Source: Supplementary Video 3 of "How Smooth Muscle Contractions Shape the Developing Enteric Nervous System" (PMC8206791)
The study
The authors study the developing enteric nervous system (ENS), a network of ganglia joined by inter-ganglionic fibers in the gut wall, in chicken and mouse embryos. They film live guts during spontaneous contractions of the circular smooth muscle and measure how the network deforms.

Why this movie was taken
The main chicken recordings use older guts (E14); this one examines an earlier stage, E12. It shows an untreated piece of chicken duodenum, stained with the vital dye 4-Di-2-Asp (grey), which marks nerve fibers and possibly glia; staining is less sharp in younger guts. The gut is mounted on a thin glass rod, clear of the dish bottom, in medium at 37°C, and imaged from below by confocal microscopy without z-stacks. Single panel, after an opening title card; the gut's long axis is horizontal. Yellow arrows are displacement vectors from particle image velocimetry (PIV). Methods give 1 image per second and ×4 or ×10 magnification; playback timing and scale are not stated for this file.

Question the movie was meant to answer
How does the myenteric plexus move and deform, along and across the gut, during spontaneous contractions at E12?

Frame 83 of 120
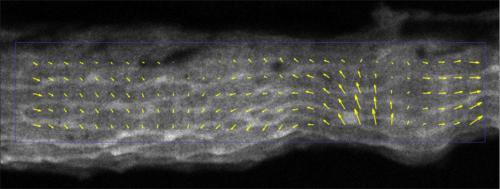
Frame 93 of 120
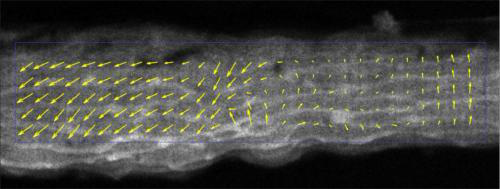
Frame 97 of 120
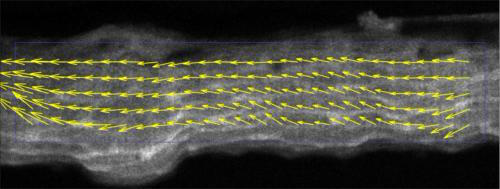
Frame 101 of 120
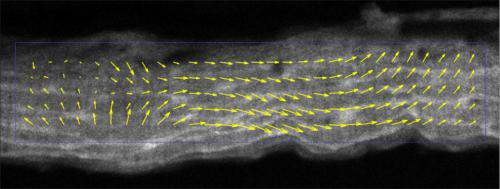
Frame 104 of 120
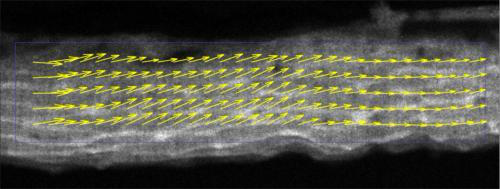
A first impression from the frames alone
A new wave starts at the edge of recently contracted tissue and runs only away from it, with a weak, failed limb on the other side. Frames: after the squeeze that ended at the far end (83-86) and a near-still pause (89), frame 92 shows two separate zones where strands swing toward the lower wall. The stronger is on the notched-end side of the middle, the weaker in the still-narrow far half. By 93 only the first has become a notch-and-pouch squeeze, which runs to the notched end by 96-97. The far half shows shared tilts but no sustained notch. Judged against the bright node on the upper edge, the notch at 93 lies clearly nearer the notched end than the narrowings at 31-34 and 74-75. Established: embryonic gut waves are myogenic, and excitable, refractory muscle can make waves start locally and spread. Inference: the wave may have tried to spread both ways but failed where muscle was refractory or still shortened. Reversal of direction would then come from recent contraction history, without neural polarity. Distension at that border could also have triggered it by stretch.

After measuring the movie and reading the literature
Some mid-gut squeezes spread only one way
In one film of an embryonic chick gut, a squeeze that began mid-segment spread away from the half that had just squeezed and not back into it; this fits muscle needing recovery time in 2 of the 3 starts that could be judged, but starts in a mouse film do not follow the same rule, so the cause is untested.

Untested first: no film here records excitation, so refractory block is an inference. Calcium imaging, pacing at varied delays and many cycles would be needed.

What is seen. After the right half of this E12 chick duodenum squeezes (frames 81-86) and the tissue rests (87-91), a zone at x0 220-280 narrows and lengthens abruptly at frame 93, by 41 % in total. I measured this with the drawn arrows masked and in tissue coordinates, because the gut slides bodily. Tissue further left squeezes at 97-103, about 25 px/frame. The right half does not squeeze again to the end of the film. The one-sided start is real.

The 'failed limb' is not supported. Strands on the right do swing down at frame 92, but at x0 340 the tissue widens (+1.0, +2.6, +2.4 %) and its wall moves outward. Arrows show displacement, not contraction. The run to the left end is partly sliding, and the left margin narrows separately, with x0 76-100 peaking before x0 124-172, so a collision is likely there.

Does recent contraction set the direction? Of four mid-field starts, one (36) has no visible history. Of the other three, two fit: start 93 ran left into tissue 28-37 frames after its last squeeze and not right, where the gap was 7-12; start 74 ran right (gap about 35-38) and not left (gap 8-13). Start 49, a weak one, does not fit: it did not clearly enter the left half, which had shown no squeeze since the film began. Rest time and width also covary, so stretch could do the same work.

The rule does not carry over. In mouse Video 4, one of three in-field starts is two-sided; of the two right-only starts, one ran into less rested tissue and one into tissue no more rested than the other side. Other films mostly show waves crossing the field.

In the passages and Figures 1, 2 and 5 that I opened, the source paper does not report this; it uses the film to state that longitudinal stretch occurs at E12. The nearest paper states a 10-60 s refractory period and annihilation for chick gut muscle, with each start giving two symmetric waves; unidirectional waves are also seen at E8-E12. What is left is one measured one-sided start in one gut, with a plausible but untested cause: a new case of known excitable-muscle behaviour.

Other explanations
1. Stretch or load (about 20 %): the left half is wide before 93 and the right bulges before the 74-86 wave, so width and rest time covary and cannot be separated.
2. Several independent starts, with the left 97-103 squeeze arriving mainly from the left margin and colliding with the mid-gut one (about 20 %). For: narrowing at x0 60 from 95; the earlier left-half squeeze at 57-65 did come from the left end (rho 0.58). Against: timing from x0 284 to 100 runs leftward overall, although x0 76-100 peaks (98-99) before x0 124-172 (101), which favours a collision.
3. One-sided starts from fixed local differences in coupling or excitability, or a limb outside the focal plane (about 8 %). For: mouse right-only starts ignore rest time. Against: direction reverses in this gut.
4. Right side excited but already too shortened to show it (about 4 %). Against: it widens at 92-94, so it could move.
5. Neural polarity (about 2 %): motility at this stage is reported as independent of neural input; not tested here.
6. PIV, focus or drift artefact for the squeeze itself (about 1 %): independent tracking and wall outline agree.

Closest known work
Nearest: PMC9465477 (opened), Chevalier 2022. Same: local myogenic starts, 10-60 s refractory time in chick gut muscle, annihilation; its rules forbid re-entry into refractory tissue. Differs: describes each start as two symmetric waves; a simulation. Left as new: only a measured one-sided start in strain maps of one E12 duodenum.
- PMC8874353 (opened by passages): E12 chick midgut; bidirectional waves dominate, some unidirectional. No link to recent contraction seen; map excludes duodenum.
- PMC5319669 (opened by passages): E5-E9 waves both ways, nucleation of two opposite waves, annihilation.
- PMC10245550 (opened by passages): light-evoked waves run both ways in E12 hindgut; one-way hindgut-to-cloaca coupling for which refractoriness is judged irrelevant.
- PMC11903454 (opened by passages): passing waves reset and suppress local rhythm in chick caecum.
- PMC11458798 (opened by passages): mouse calcium waves start at random points and go both ways.
- PMC6158196: tried, not available.

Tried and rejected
- Edge maps in image coordinates: the gut slides several pixels per frame, so tissue coordinates were used.
- First search range too small for fast frames, widened; left frames 105-113 remain unreliable and are not used.
- Strict left-right alternation from one pacemaker: rejected, the left squeeze at 57-65 came from the left end.
- Second notch at 93-96 as a right-going limb: rejected, the wall there does not move in.
- Rest-time rule as a general rule: rejected for the mouse movie.
- Times in seconds: dropped, the frame interval of this file is not certain.

